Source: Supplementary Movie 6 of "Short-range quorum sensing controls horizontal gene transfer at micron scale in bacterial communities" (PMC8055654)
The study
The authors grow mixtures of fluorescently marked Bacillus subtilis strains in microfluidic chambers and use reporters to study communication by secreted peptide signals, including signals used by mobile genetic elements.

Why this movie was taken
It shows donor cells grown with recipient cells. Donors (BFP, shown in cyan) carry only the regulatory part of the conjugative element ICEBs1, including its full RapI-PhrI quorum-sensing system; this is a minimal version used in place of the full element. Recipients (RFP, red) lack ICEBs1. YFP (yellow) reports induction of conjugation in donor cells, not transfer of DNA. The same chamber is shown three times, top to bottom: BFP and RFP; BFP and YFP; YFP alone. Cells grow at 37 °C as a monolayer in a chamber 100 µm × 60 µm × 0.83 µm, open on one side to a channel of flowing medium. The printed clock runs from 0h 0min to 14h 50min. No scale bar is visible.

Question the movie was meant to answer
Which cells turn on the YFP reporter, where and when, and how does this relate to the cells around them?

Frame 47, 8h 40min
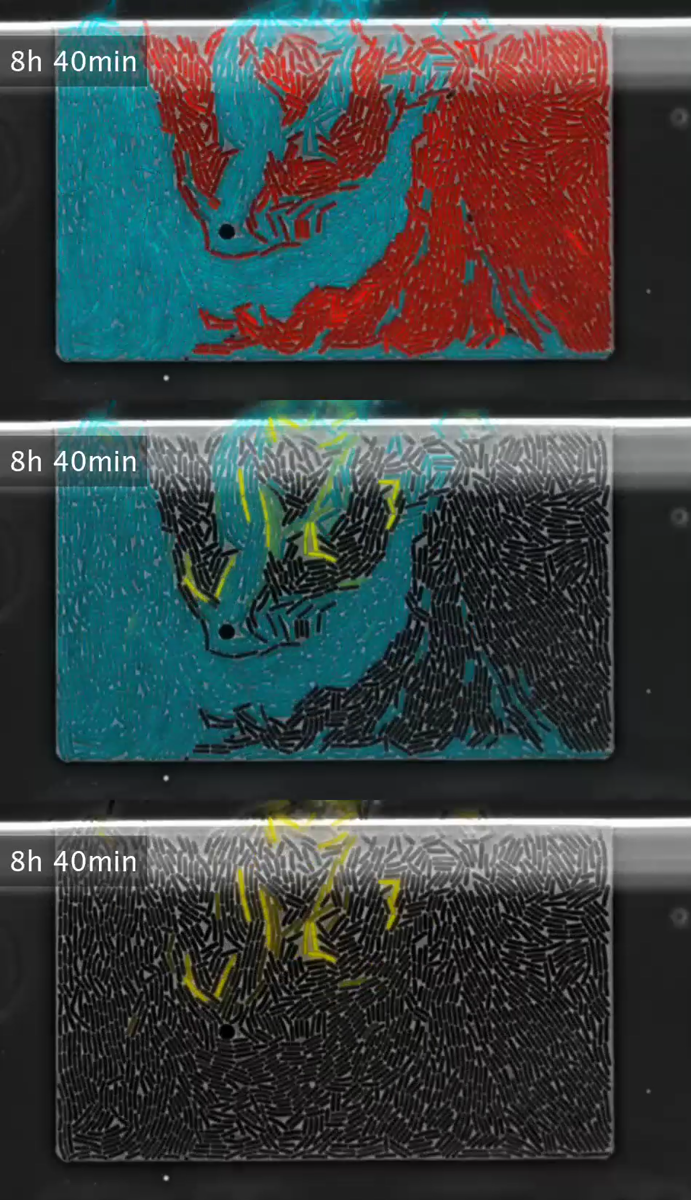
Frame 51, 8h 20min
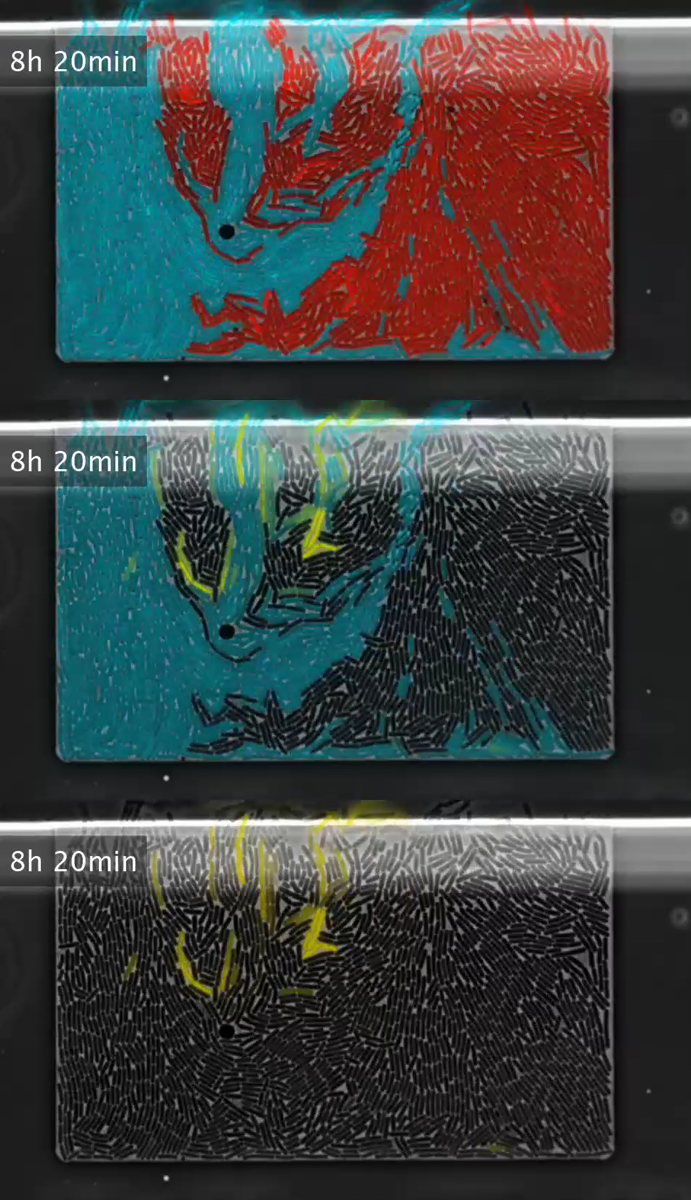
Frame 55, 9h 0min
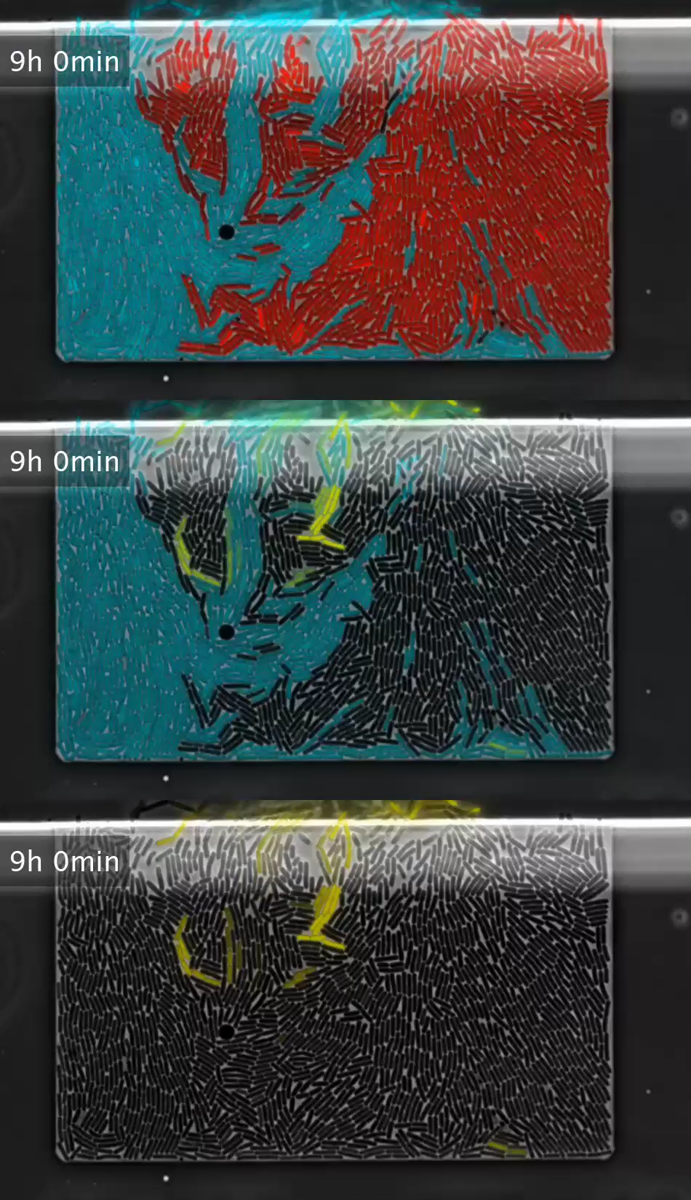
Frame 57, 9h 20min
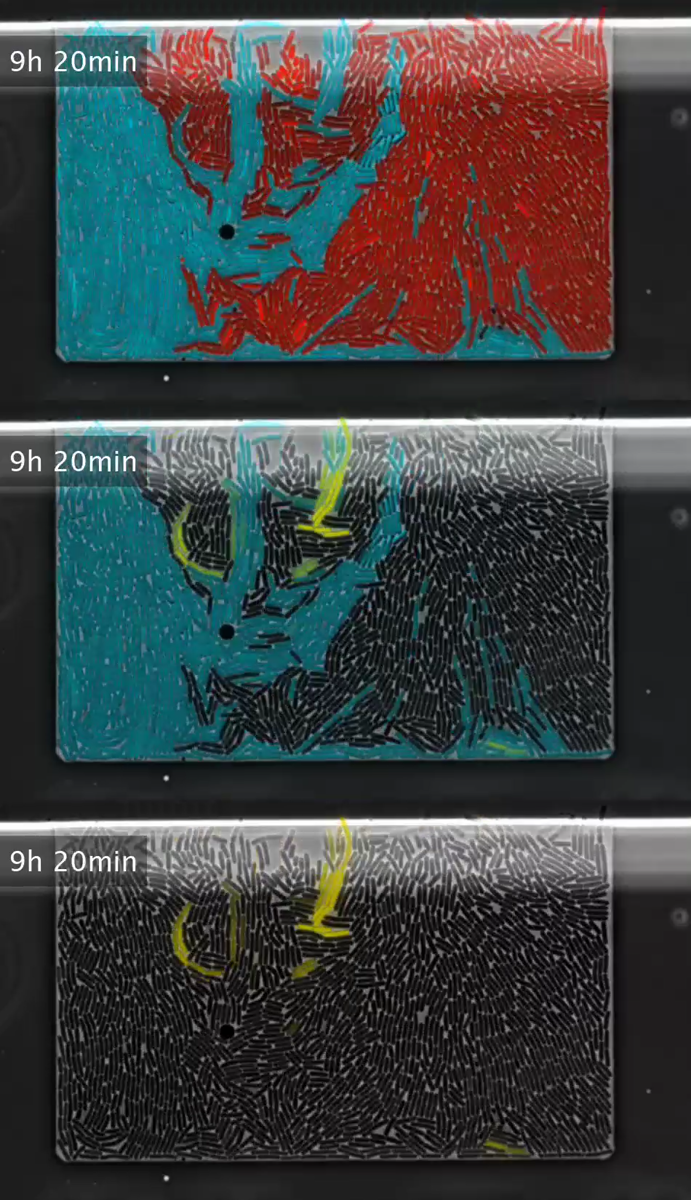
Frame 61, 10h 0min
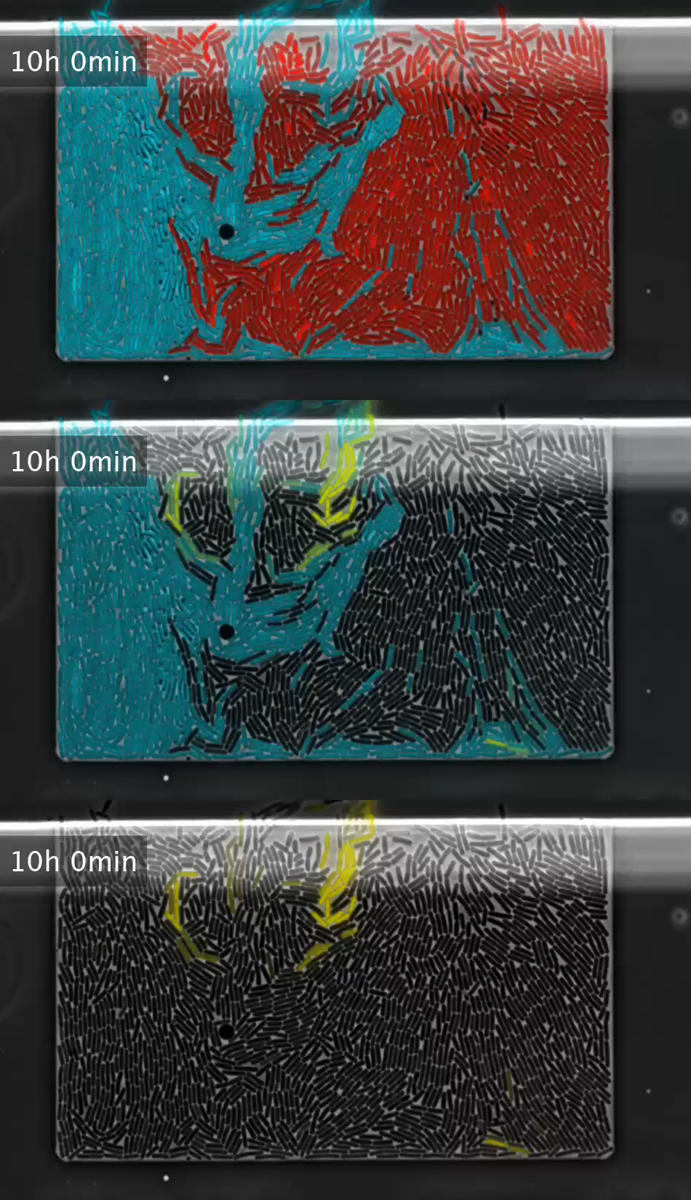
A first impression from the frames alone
Induced donors stay on after their recipient shield thins and they come to lie against the donor bulk. Seen: around frames 46-50 these donors sit in a V with recipients on both sides. By about frames 57-61 they form a thin arc with recipients on one side and solid donors close on the other, yet YFP stays clear while the arc lengthens, and it weakens only around frames 61-66. Inference: if bulk PhrI acts over a few cells, these donors should have shut off. Either the on-state has memory (for example slow repressor recovery after ImmR loss), inhibition reaches about one cell, or stable YFP hides an earlier shut-off. It is a natural on-then-exposed experiment inside one lineage.

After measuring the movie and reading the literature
Leftover glow fades after donors lose recipient shield
In one bacterial lineage, two of two glowing donor groups that came to lie against other donors stayed visibly bright but faded over the next hours, in one of them about as fast as growth would thin out leftover glow, whereas a bright donor clump in a second movie touched donors and did not fade.

The tests this claim most needs, an unstable reporter and tracked raw cells over many exposure events, could not be run, and the one automated test over all bright pixels showed no relation between recipient neighbours and later fading. What follows describes one lineage.

Donors sandwiched among recipients glow yellow when their conjugation programme is induced. The first reader saw a V of bright donors that later lay against solid donors and stayed yellow, and offered memory, one-cell inhibition or stable YFP as causes.

The visible part is right: the line stays yellow and lengthens. Two details are wrong. The right arm had lost its recipient lid by frames 37-38 and faced donors from frame 40. And fading starts at about frame 44 on the right and frame 52 at the left base, when non-glowing donors slid in behind it, not at 61-66.

Both exposed arms fade (2 of 2). In the right arm, the only one where length and total could be followed, peak intensity falls at 0.37 per hour while length grows at 0.38 and total YFP is flat on average. That is what dilution of a stable protein predicts. The reporter is 3xYFP with no degradation tag named in the strain list. The upper-left segment dips and recovers (114, 100, 131) in the same frames, so bleaching or focus is unlikely.

Several measurements cut the other way. The right arm's total still rose 20% between frames 44 and 50, so net production ended about 60-120 minutes after the lid lifted; slow reversal is possible. The upper-left segment stays bright at frames 61-63 with almost no recipients directly outside it. The recipient fraction within 4.2 µm does not separate fading from bright segments. In Movie 7 a clump touching donors stayed bright for 80 minutes, so 2 of 3 donor-contact events fade; a patch that dims there was thickening, not newly exposed.

Stable YFP outlasting production is my preferred explanation at about 55%. That exposure is the cause, and PhrI the messenger, is inference. The published inhibition zone makes it plausible.

The paper plots static induction against neighbourhood (Fig. 4d and Supplementary Fig. 21) and excludes cells near the outlet because neighbourhoods change abruptly. I saw no shut-off analysis in the parts I read; Supplementary Figs 18 and 19 were read as captions only. ICEclc, by contrast, commits irreversibly. What remains is a small, mostly expected case and a possible caution for snapshot counts.

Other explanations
1. Slow reversal or memory of the on state (RapI carry-over, slow ImmR recovery): about 20%. For: the 60-120 min of continued gain in the right arm, the Movie 7 clump and the late upper-left segment. Against: the flat total in f44-56 and the quick onset in the left base. YFP maturation could give part of the lag; not tested.
2. Shut-off not caused by exposure (spontaneous, or growth state): about 20%. Cannot be excluded with two arms of one lineage; the failed population test and Movie 7 leave it open.
3. Display or tracing artefact: about 5%. A neighbouring segment not fading argues against bleaching, focus or rescaling; nonlinear display and redrawn traces could distort slopes.
Inhibition reaching only about one cell is not exclusive of the above. The bright upper left behind other donors or a single recipient file is compatible with it, but it was not tested.

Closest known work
Nearest: PMC8055654, the source paper (opened): same movie and system, static neighbourhood dependence and 2.0/4.2 µm ranges. Left as new: only a description of one lineage fading after its neighbours change. 
PMC9286271 (opened, passages): ICEclc in Pseudomonas, a bistable state from which cells do not return; different element and trigger. 
PMC8032392 (opened, passages): RapI-PhrI-ImmR-ImmA control and frequency-dependent benefit of ICEBs1; population level, no single-cell reversal in the passages read. 
PMC9578413 (opened, passages): clustered ICEBs1 transfer in biofilms; no loss-of-shield kinetics in the passages read. 
Dilution of stable fluorescent protein after promoter shut-off is established knowledge, not looked up here.

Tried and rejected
Optical-flow test over all induced pixels (5,873 pixel tracks): no relation between recipient fraction and later YFP change (Spearman 0.04; per-frame median 0.005; 54% of 63 frames positive). This came out against the explanation as a general rule. Starting level 110 or more: no difference (-0.04 to -0.06). Starting level 70-110: -0.22 at low and +0.06 to +0.15 at high recipient fraction; this favourable subset was picked afterwards and is not used as evidence. The method is weak (end value is a local maximum that can borrow from neighbours; flow raised correlation only 0.83 to 0.94) and no positive control was run. A 'clean' dilution balance for the left base was rejected because the trace changed length at f57. Searches found no single-lineage ICEBs1 reversal; they match titles and abstracts only.

